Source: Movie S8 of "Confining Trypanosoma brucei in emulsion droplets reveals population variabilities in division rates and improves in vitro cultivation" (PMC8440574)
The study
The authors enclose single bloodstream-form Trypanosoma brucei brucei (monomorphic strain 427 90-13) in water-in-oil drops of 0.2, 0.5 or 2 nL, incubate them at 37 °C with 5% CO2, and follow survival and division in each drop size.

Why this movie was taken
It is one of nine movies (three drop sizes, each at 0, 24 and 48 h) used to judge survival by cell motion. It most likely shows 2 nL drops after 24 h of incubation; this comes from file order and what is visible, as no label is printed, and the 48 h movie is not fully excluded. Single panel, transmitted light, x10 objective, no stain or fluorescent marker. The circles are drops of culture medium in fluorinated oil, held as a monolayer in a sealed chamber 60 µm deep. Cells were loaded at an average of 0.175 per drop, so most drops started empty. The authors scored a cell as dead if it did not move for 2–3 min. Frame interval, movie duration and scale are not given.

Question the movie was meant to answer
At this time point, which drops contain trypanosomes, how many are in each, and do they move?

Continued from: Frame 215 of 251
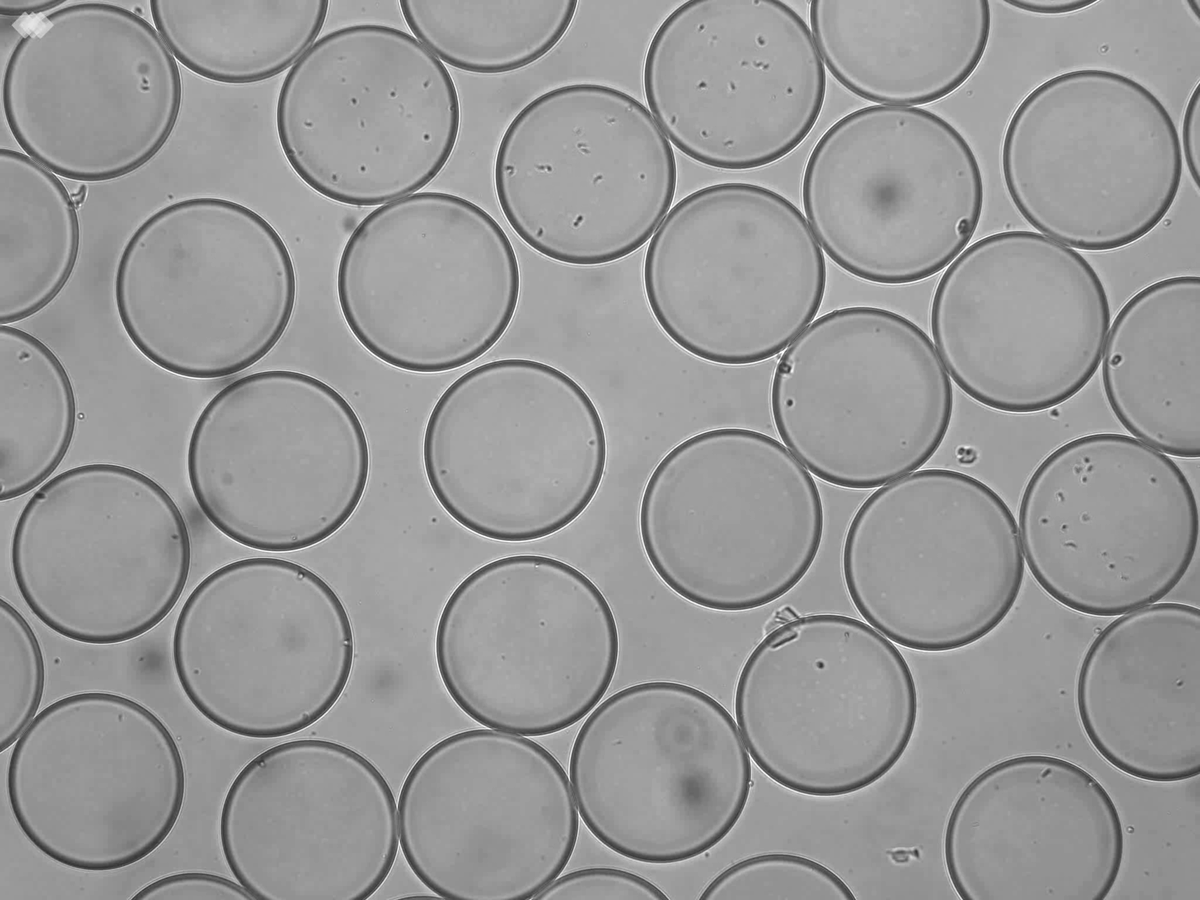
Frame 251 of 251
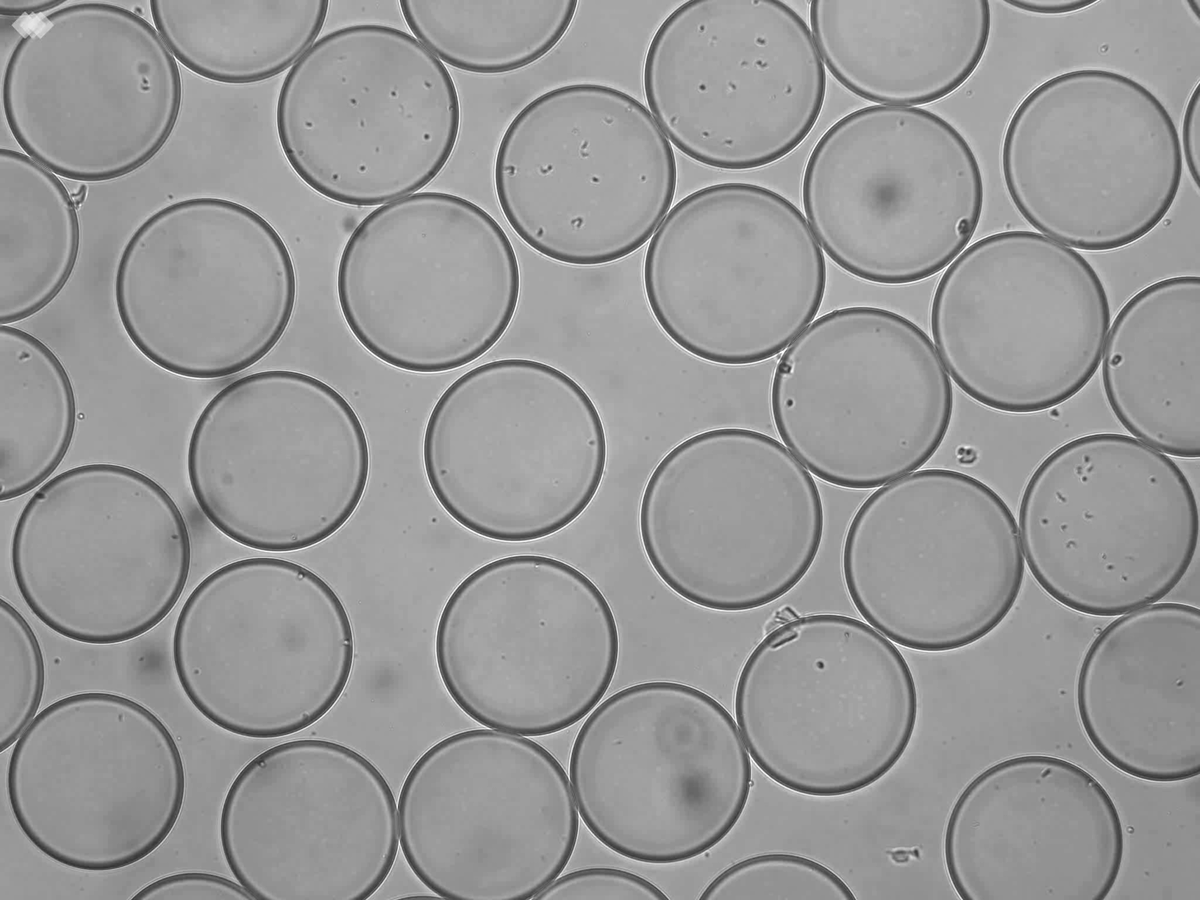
The trypanosomes are still driving their flagella at the end of the movie, as actively as at the start. In the clearest group, cells in the upper middle bend, re-angle and stretch while staying near their places. The low two-lobed body changes from a short bar to an open loop. It took arched shapes earlier and straightened again, so this is another posture rather than a step toward separation. One cell is an exception to the standstill: near the upper rim of that drop, it has crept steadily inward, about 20 µm since the start, while its neighbours went elsewhere or nowhere. Weak directed swimming probably explains this better than flow.

Motility therefore supports living cells in the crowded drops, but not the viability of every member. One whole group stays much quieter than the other three, and the compact edge body and the specks in sparse drops show no convincing movement. Without a time scale, this cannot be equated with the authors' 2–3 min death test.

The group sizes fit about four doublings from one founder, but they do not fix the time point. In another recording of these drops, probably earlier because moving cells are present in drops that are lifeless here, the groups are already nearly this large. This recording is therefore probably the later one, near 48 h, with growth stalled, although the movie's title gives 24 h.

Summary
Each closed drop acts as a tiny culture in which a founder trypanosome must live and divide on the medium sealed in with it. At frame 1, four drops each hold roughly ten to seventeen cells, while most show none. These groups are lineages: another movie of the study shows the same drops with one or two moving cells in three of the four.

From frame 1 through frame 251, cells in the groups bend, turn and change outline independently of their neighbours, yet mostly stay near their places. Their flagella therefore probably keep beating, which costs ATP, but produce little net travel; one cell creeps about 20 µm. Three groups are vigorous and one is much quieter. No completed division, clear gain in number, crossing between drops or fading of activity is seen. Specks in sparse drops stay fixed. Some are debris, but at least one is probably a dead lineage, since its drop holds a moving cell in other recordings.

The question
The movie answers this partly. Frame 1 shows which drops are occupied: four contain groups of roughly ten to seventeen trypanosomes, though overlapping or out-of-focus cells prevent exact counts. A few others hold one or two specks. Comparing frames 1, 71, 121, 178 and 251 shows movement in all four groups, most clearly in the central crowded drop, and none in the sparse drops. Viability of every member is not shown, and without a time scale stillness cannot be matched to the 2–3 min criterion. The title gives 24 h, but file order is unreliable here: the last 2 nL file shows the founders. A third recording shows groups almost this large, plus moving cells in two drops that have none here. Since death is not reversible, this movie is probably the last of the three, near 48 h.

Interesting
First, survival differs between lineages sealed in the same medium. At least seven drops held moving cells at some time, but only four do here. Small founder numbers, poor founder health or differences in drop contents could decide this. I am fairly confident of the losses, but not of their cause. Continuous imaging of each drop from loading would show when each lineage fails.

Second, the surviving groups seem to have nearly stopped growing between recordings, at about 5–8.5 million cells per mL, and one has become quieter than in the presumed earlier recording. Exhausted glucose or accumulated waste could explain both; confidence is moderate, because it rests on the inferred order. Measuring glucose and pyruvate in drops, or comparing larger drops with the same founders, would test this.

Third, the cells move without dispersing. They may be tumbling in thin medium, as most cultured bloodstream forms do (PMC3499580), or be short of energy. Two-lobed bodies, such as the low one in the central drop, could be late dividers or single bent cells, since they are no longer than one trypanosome. Fast imaging through the drop depth, with a flagellar marker and added methylcellulose, could separate these.

